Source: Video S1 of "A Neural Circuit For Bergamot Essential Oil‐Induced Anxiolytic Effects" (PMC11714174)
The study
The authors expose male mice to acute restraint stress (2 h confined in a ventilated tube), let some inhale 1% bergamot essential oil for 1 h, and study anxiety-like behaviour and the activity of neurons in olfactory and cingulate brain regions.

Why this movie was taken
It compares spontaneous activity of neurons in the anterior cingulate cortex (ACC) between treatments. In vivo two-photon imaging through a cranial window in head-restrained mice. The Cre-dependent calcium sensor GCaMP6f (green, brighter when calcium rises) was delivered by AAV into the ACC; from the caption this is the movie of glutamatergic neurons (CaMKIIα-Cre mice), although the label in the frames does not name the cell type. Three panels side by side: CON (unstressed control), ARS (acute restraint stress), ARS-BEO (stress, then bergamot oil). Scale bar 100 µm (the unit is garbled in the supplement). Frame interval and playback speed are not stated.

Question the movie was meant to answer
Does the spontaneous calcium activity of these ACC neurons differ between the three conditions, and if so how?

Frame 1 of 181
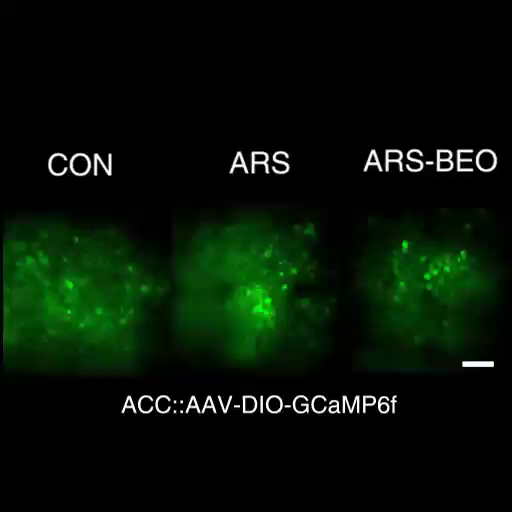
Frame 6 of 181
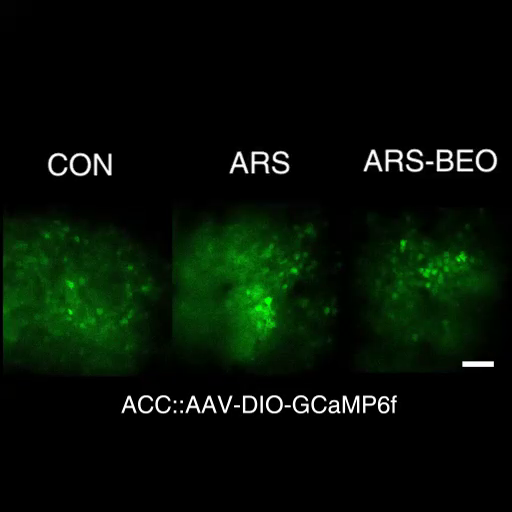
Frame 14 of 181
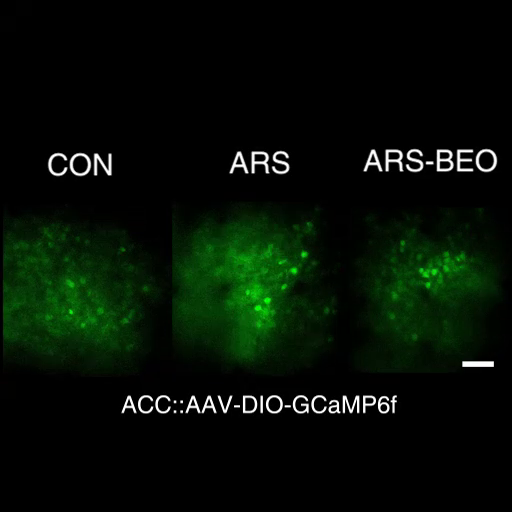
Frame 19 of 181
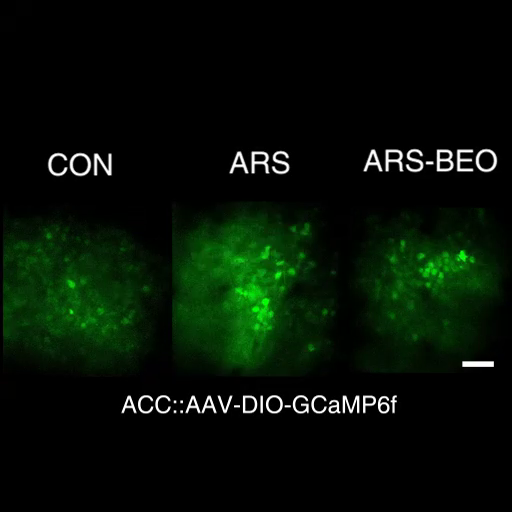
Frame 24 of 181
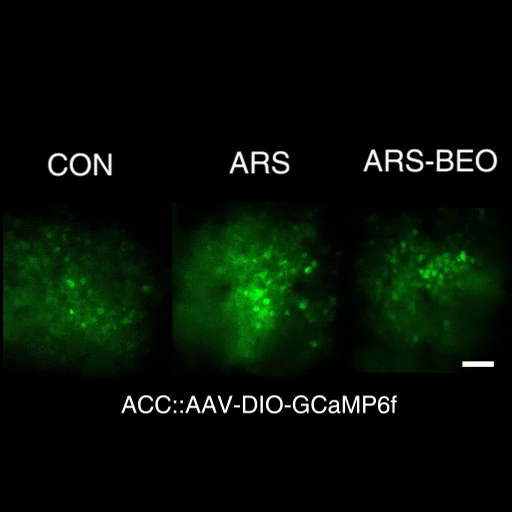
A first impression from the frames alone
Bergamot-treated neurons appear to alternate between the group's outer end and a neuron outside the group. Seen in the frames and notes: the outer end is prominent near 19-21, 47, 70, 88, 99 and 131, while the separate neuron is prominent near 1-6, 37-42, 57, 77-78, 92-94 and 109, with inner cells often bright in between. This field holds stillest until about 140, so movement is a weaker explanation than in ARS. Inference: competing ensembles coupled through inhibition, or a slow cycle of input, could produce such turn-taking. The separate neuron in different notes may not always be the same cell, and sparse sampling can make random firing look alternating.

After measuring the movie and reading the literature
Apparent turn-taking of neurons matches chance
In one bergamot-treated mouse, a lone bright neuron and the cells at the far end of a cluster each flash repeatedly, but their longest run of taking turns (7 events in a row) is what shuffled timing would give.

The reader saw a lone bright neuron and the outer end of a cell cluster take turns in the bergamot-treated mouse, and proposed competing ensembles. The decisive test, silencing interneurons, cannot be run on a movie. The timing tests that can be run do not support turn-taking beyond chance.

Seen: after alignment the lone neuron stays in place, with a smaller cell touching it. Both places show sharp rises and slow decays: seven events in the lone cell and four in the main outer cell within frames 5-131. The frame list is fair: after removing drift, the outer group outranks the lone cell in 8 of 8 listed frames and the reverse holds in 9 of 10. Yet at 6 and 92-94 both are high, and the outer end is not a unit (r 0.13-0.39).

Turn-taking was tested directly. The longest strictly alternating run is 7 events; shuffled trains average 6.1 (p = 0.51). Lone-cell events begin with the outer cell above its median in 4 of 7 cases, against 3.5 expected. Joint peaks occur in 12 frames against 11.4 expected. No lag shows unusual opposition (p = 0.94).

Some measurements lean the reader's way. The detrended correlation is slightly negative at every setting (-0.17 to -0.19, p 0.08-0.13) and in both halves tested, most at 36-92 (-0.28, p = 0.33). Outer events fell on a low lone cell in 3 of 4 cases (p = 0.35). A delayed positive peak at 12 frames reaches p = 0.044 before correction, but 17% of pairs do as well. Across the panel, cells are slightly more correlated than shuffled ones, so I do not claim that they are independent. A planted opposition of -0.5 was found in 85% of trials; a weak one could be missed.

The likeliest account (about 82%) is slow recurrent events with no detectable coupling between these two places. That choosing the brightest spot per frame produced the impression is inference. Movement coincides with some onsets, but 17, 47, 57, 68, 92 and 107 fall outside it.

Fig. 5 and Fig. S11 and the passages read give amplitudes, examples and expression, not timing between cells. Resting transients in ACC pyramidal cells are known (PMC5919951); opposed groups exist in visual cortex under visual drive (PMC11015011). Neither shows alternation here. The claim covers these cells, in one panel and one mouse; nothing new remains.

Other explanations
1. Competing ensembles through inhibition (about 5%). Not testable here: no interneuron silencing accompanies the imaging and the two cell types were filmed in separate mice lines. For: slightly negative r, 3 of 4 outer events on a low separate cell, the interleaved stretch 36-92; the paper shows GABA to glutamate inhibition in ACC. Against: 4 of 7 separate-cell events occur with the outer cell above its median; both high at 6 and 92-94; outer cells do not act as a unit.
2. Shared slow or delayed input (about 8%). For: regular separate cell (interval CV 0.19); lag-12 peak p = 0.044 uncorrected; correlation spread above shuffled. Against: 17% of pairs do as well at some lag; autocorrelation ranks 5th of 53.
3. Motion or focus (about 3%; other causes make up the rest). For: jumps at about 15, 35, 75, 88, 114, 126, 145, some coinciding with onsets 36, 75, 86, 123. Against: onsets 17, 47, 57, 68, 92, 107 fall outside jump frames and decay over many frames.
4. Compression or splicing: frame 1 blocky; no duplicates, negligible saturation in this panel. Not a driver.

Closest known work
PMC5919951 (opened by passage), nearest: spontaneous two-photon calcium transients of ACC pyramidal cells in awake head-restrained mice. Same: area, cell class, method, resting events. Differs: pain, GCaMP6s, layer 5; no alternation in the passages read. Nothing is left as new here once the alternation fails its tests.
PMC11714174 (opened, source): reports amplitudes per group.
PMC11015011 (opened by passage): V1 'onsembles' and 'offsembles', cells inactivated while others are active; visually driven, volumetric, different area.
PMC8376248 (not opened): spontaneous ensembles in V1.
PMC11398661, PMC6693558 (not opened): autocorrelation distorts correlation tests, hence the shift controls.

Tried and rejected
Raw and detrended correlation, circular-shift and phase-random controls to 30 lags, event-order shuffles, co-peaks, all-pair comparison, planted control, periodicity ranking; longest alternating run, event-by-event state of the other cell, sub-windows and four neuropil factors. First registration script failed on a library argument. Dropped: regularity of the separate cell; its distant partner; a treatment effect from a check, since panels differ in motion, brightness and cell number and pair correlations exceed shuffled in all six.
Not runnable: control odour, interneuron silencing, repeat in the same cells, real-time scale.

